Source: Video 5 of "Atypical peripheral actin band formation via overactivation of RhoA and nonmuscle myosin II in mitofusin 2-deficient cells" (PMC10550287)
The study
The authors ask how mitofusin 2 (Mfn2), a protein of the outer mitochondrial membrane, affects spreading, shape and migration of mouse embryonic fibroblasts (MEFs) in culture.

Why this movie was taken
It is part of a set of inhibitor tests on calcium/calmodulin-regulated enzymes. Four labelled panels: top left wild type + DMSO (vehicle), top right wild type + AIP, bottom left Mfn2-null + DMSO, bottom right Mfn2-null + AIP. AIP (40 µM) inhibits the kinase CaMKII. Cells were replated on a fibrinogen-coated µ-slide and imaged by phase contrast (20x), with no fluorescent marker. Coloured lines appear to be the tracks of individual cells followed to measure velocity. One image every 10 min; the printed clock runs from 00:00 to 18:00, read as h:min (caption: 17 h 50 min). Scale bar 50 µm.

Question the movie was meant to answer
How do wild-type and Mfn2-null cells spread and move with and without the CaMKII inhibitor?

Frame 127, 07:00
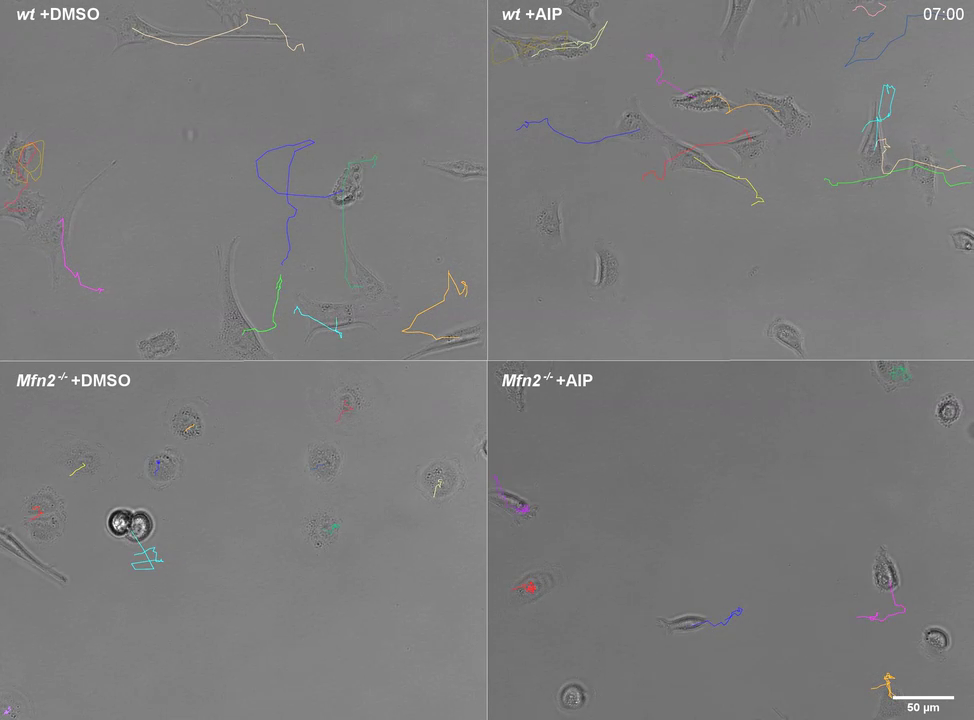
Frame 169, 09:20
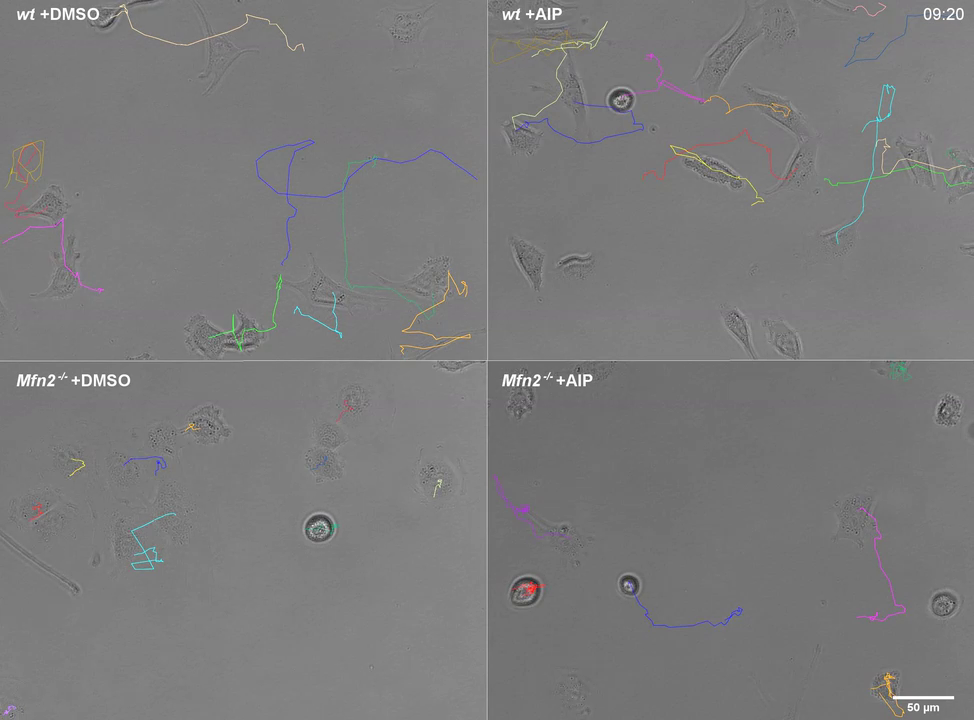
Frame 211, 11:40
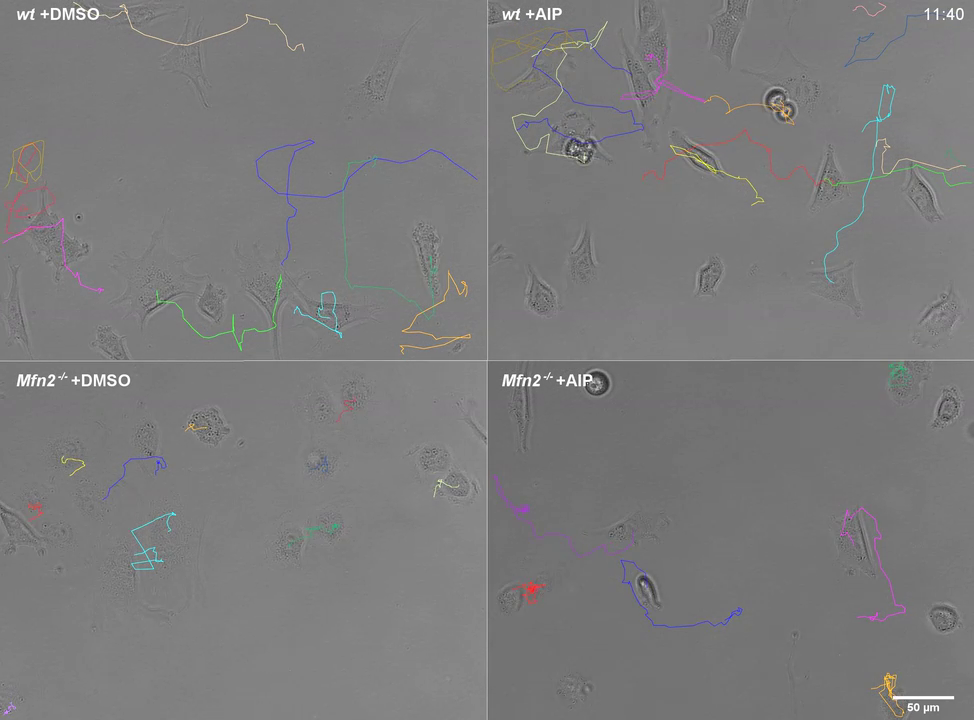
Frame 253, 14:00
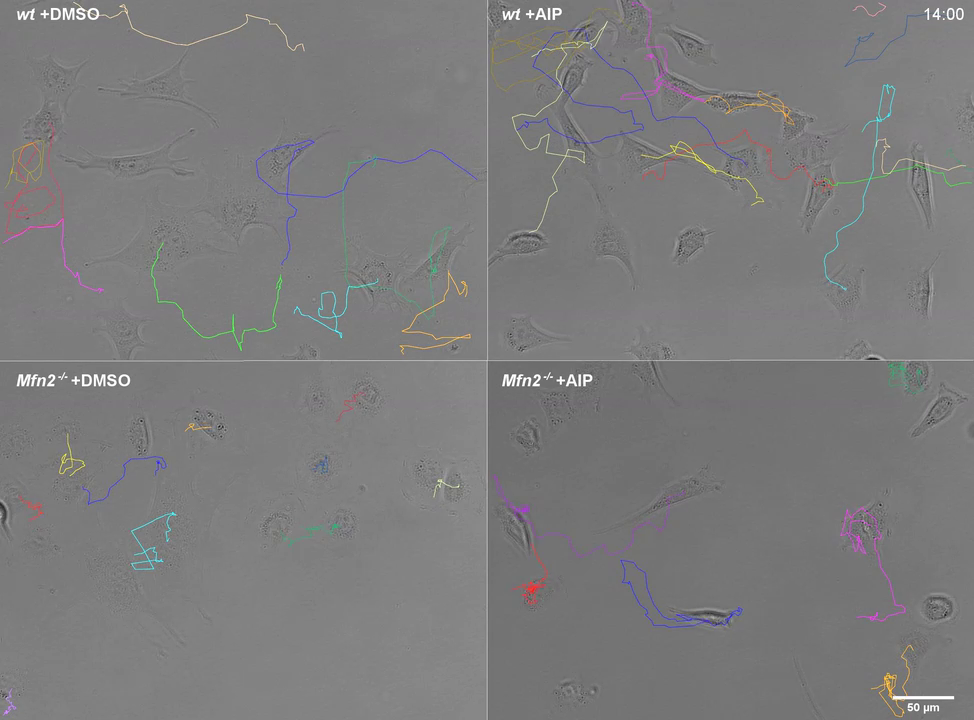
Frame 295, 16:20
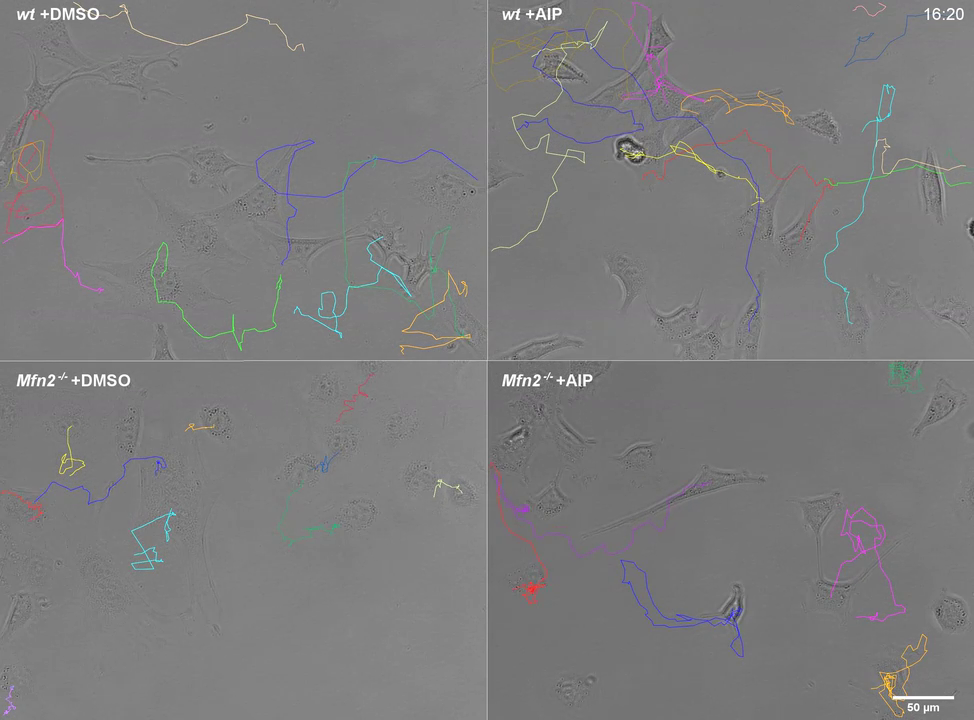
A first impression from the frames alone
A crawling null + AIP cell repeatedly rounds and re-extends without dividing, and the roundings cluster at turns in its path. This cell is a spindle at 07:00, compact near 07:40-08:10, elongated at 08:40, round at 09:10-09:40, elongated again, round near 12:20 and a spindle by 12:50. It never produces two cells. Its roundings fall close to its change of heading and its later reversal. It may cycle between a weakly attached contractile state and an adherent spindle, with each rounding erasing the front-rear axis. The notes treat these as separate partial detachments, whereas a stop-round-restart cycle would be a distinct mode of migration. The cycle is inference from one cell.

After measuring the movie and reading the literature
A crawling cell rounds, re-extends and retraces its path
One treated mutant fibroblast shortened or balled up several times and stretched out again without dividing, but neither of its two full reversals happened while it was a ball, and after touching a neighbour it crawled back close to its earlier route.

The decisive tests are missing: adhesion and myosin were not imaged, rounding rates were not compared between conditions, and turning was measured in one cell. What follows concerns that cell.

The first reader saw a real thing. In the Mfn2-null + AIP panel, one small spindle-shaped cell shortens and re-extends without dividing. It is compact at 07:20-08:10, a sphere at 09:00-09:50 and round at 12:10-12:20, with weaker compactions at 14:20 and 16:10.

The link to steering is not established. Neither of two full reversals occurred in a ball: one came on contact with a neighbour, and the other at aspect ratio 2.0-2.6. Only 6 of 28 time points with turns above 40 degrees were round, against 19 of 75 points overall. Over the whole track shape and turning are uncorrelated (p 0.36-0.39), and turns across the three roundings do not exceed random windows (P = 0.20). Some measurements point the other way. All five compactions accompany a heading change, two of them overestimated, and one of three window lengths gives p = 0.02 before 14:00. A weak link stays possible.

Rounding without division also occurs in two wild-type cells of video 3, which partly meets the reader's refuting condition. Within the main movie, however, clear cases are only in null + AIP: this cell and one other. A condition effect is not excluded.

The reader missed the route. After the contact the cell travels about 90 µm back, a median 5 µm from its outbound path; 4% of rotated or mirrored copies match as well. Its third rounding lies about 8 µm from its first compaction, so two roundings at a bend may reflect one bend passed twice (inference). It then leaves the old route.

The simplest account is stick-release crawling by a weakly attached cell. Three of five compactions accompany visible rear shortening. Contact may have triggered the first reversal and a footprint may have guided the return; both are inference.

The paper reports that AIP partly restores velocity, and Figure 4C prints this track without comment. Nearest known work: compaction and repolarisation on microlanes (PMC7153896), path retrieval through footprints (PMC8257581), and rounding after partial detachment (PMC10165398). Only the setting is new. The useful follow-up is to measure path overlap and rounding in all tracked cells.

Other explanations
1. Stop-round-restart mode in which rounding erases polarity (first reader): about 12%. For: five of five compactions accompany a heading change; one window length gives p = 0.02. Against: 0 of 2 reversals in a ball, whole-track p 0.36-0.39, the longest sphere re-extends near its old axis (42 to 19 deg), and the compact phase at the first bend keeps a protruding tip.
2. Poorly attached or drug-stressed cell: about 15%. For: late spreading, small area, a second null+AIP cell that also rounds. Against: it crawls about 100 µm out and is extended (AR about 3) at 18:00. It overlaps with the best explanation.
3. Aborted mitosis: about 5%. Against: repeated, no enlargement, no daughters, while dividing cells in the panel are larger, brighter spheres.
4. Tracking, focus or display artefact: below 3%; shapes are visible in raw frames.

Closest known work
Nearest, opened: PMC7153896. MDA-MB-231 cells on fibronectin microlanes move, become shortened and almost round, and repolarise in about 100 min. Same sequence; differs in cell type, confinement, and that reversal is imposed by the lane end.
PMC8257581, opened: cells deposit footprints and stay in visited territory. Same as the return path; differs in using mainly MDCK cells on micropatterns with many cells.
PMC10165398, opened: partial de-adhesion triggers actomyosin-dependent interphase rounding. Same shape change; there it is forced by enzyme.
PMC10881163, abstract only: fibroblasts migrate with irregular, abrupt tail retractions.
Left as new: only the setting, one CaMKII-inhibited Mfn2-null fibroblast on an unpatterned surface. The searches found no paper describing that.

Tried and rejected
First segmentation merged the cell with its neighbour and was replaced. The automatic rounding detector mixed mitoses, granular flat cells and repeats of one cell, so its totals are not rates; montages were inspected by eye. The null+AIP cell at 12:40-13:20 and two wt+AIP episodes (13:10, 17:00) could not be classed. My earlier statement of a single reversal was wrong: a second is at 15:20-15:40. Retracing was not measured in other cells, though some overlaid tracks look doubled back.

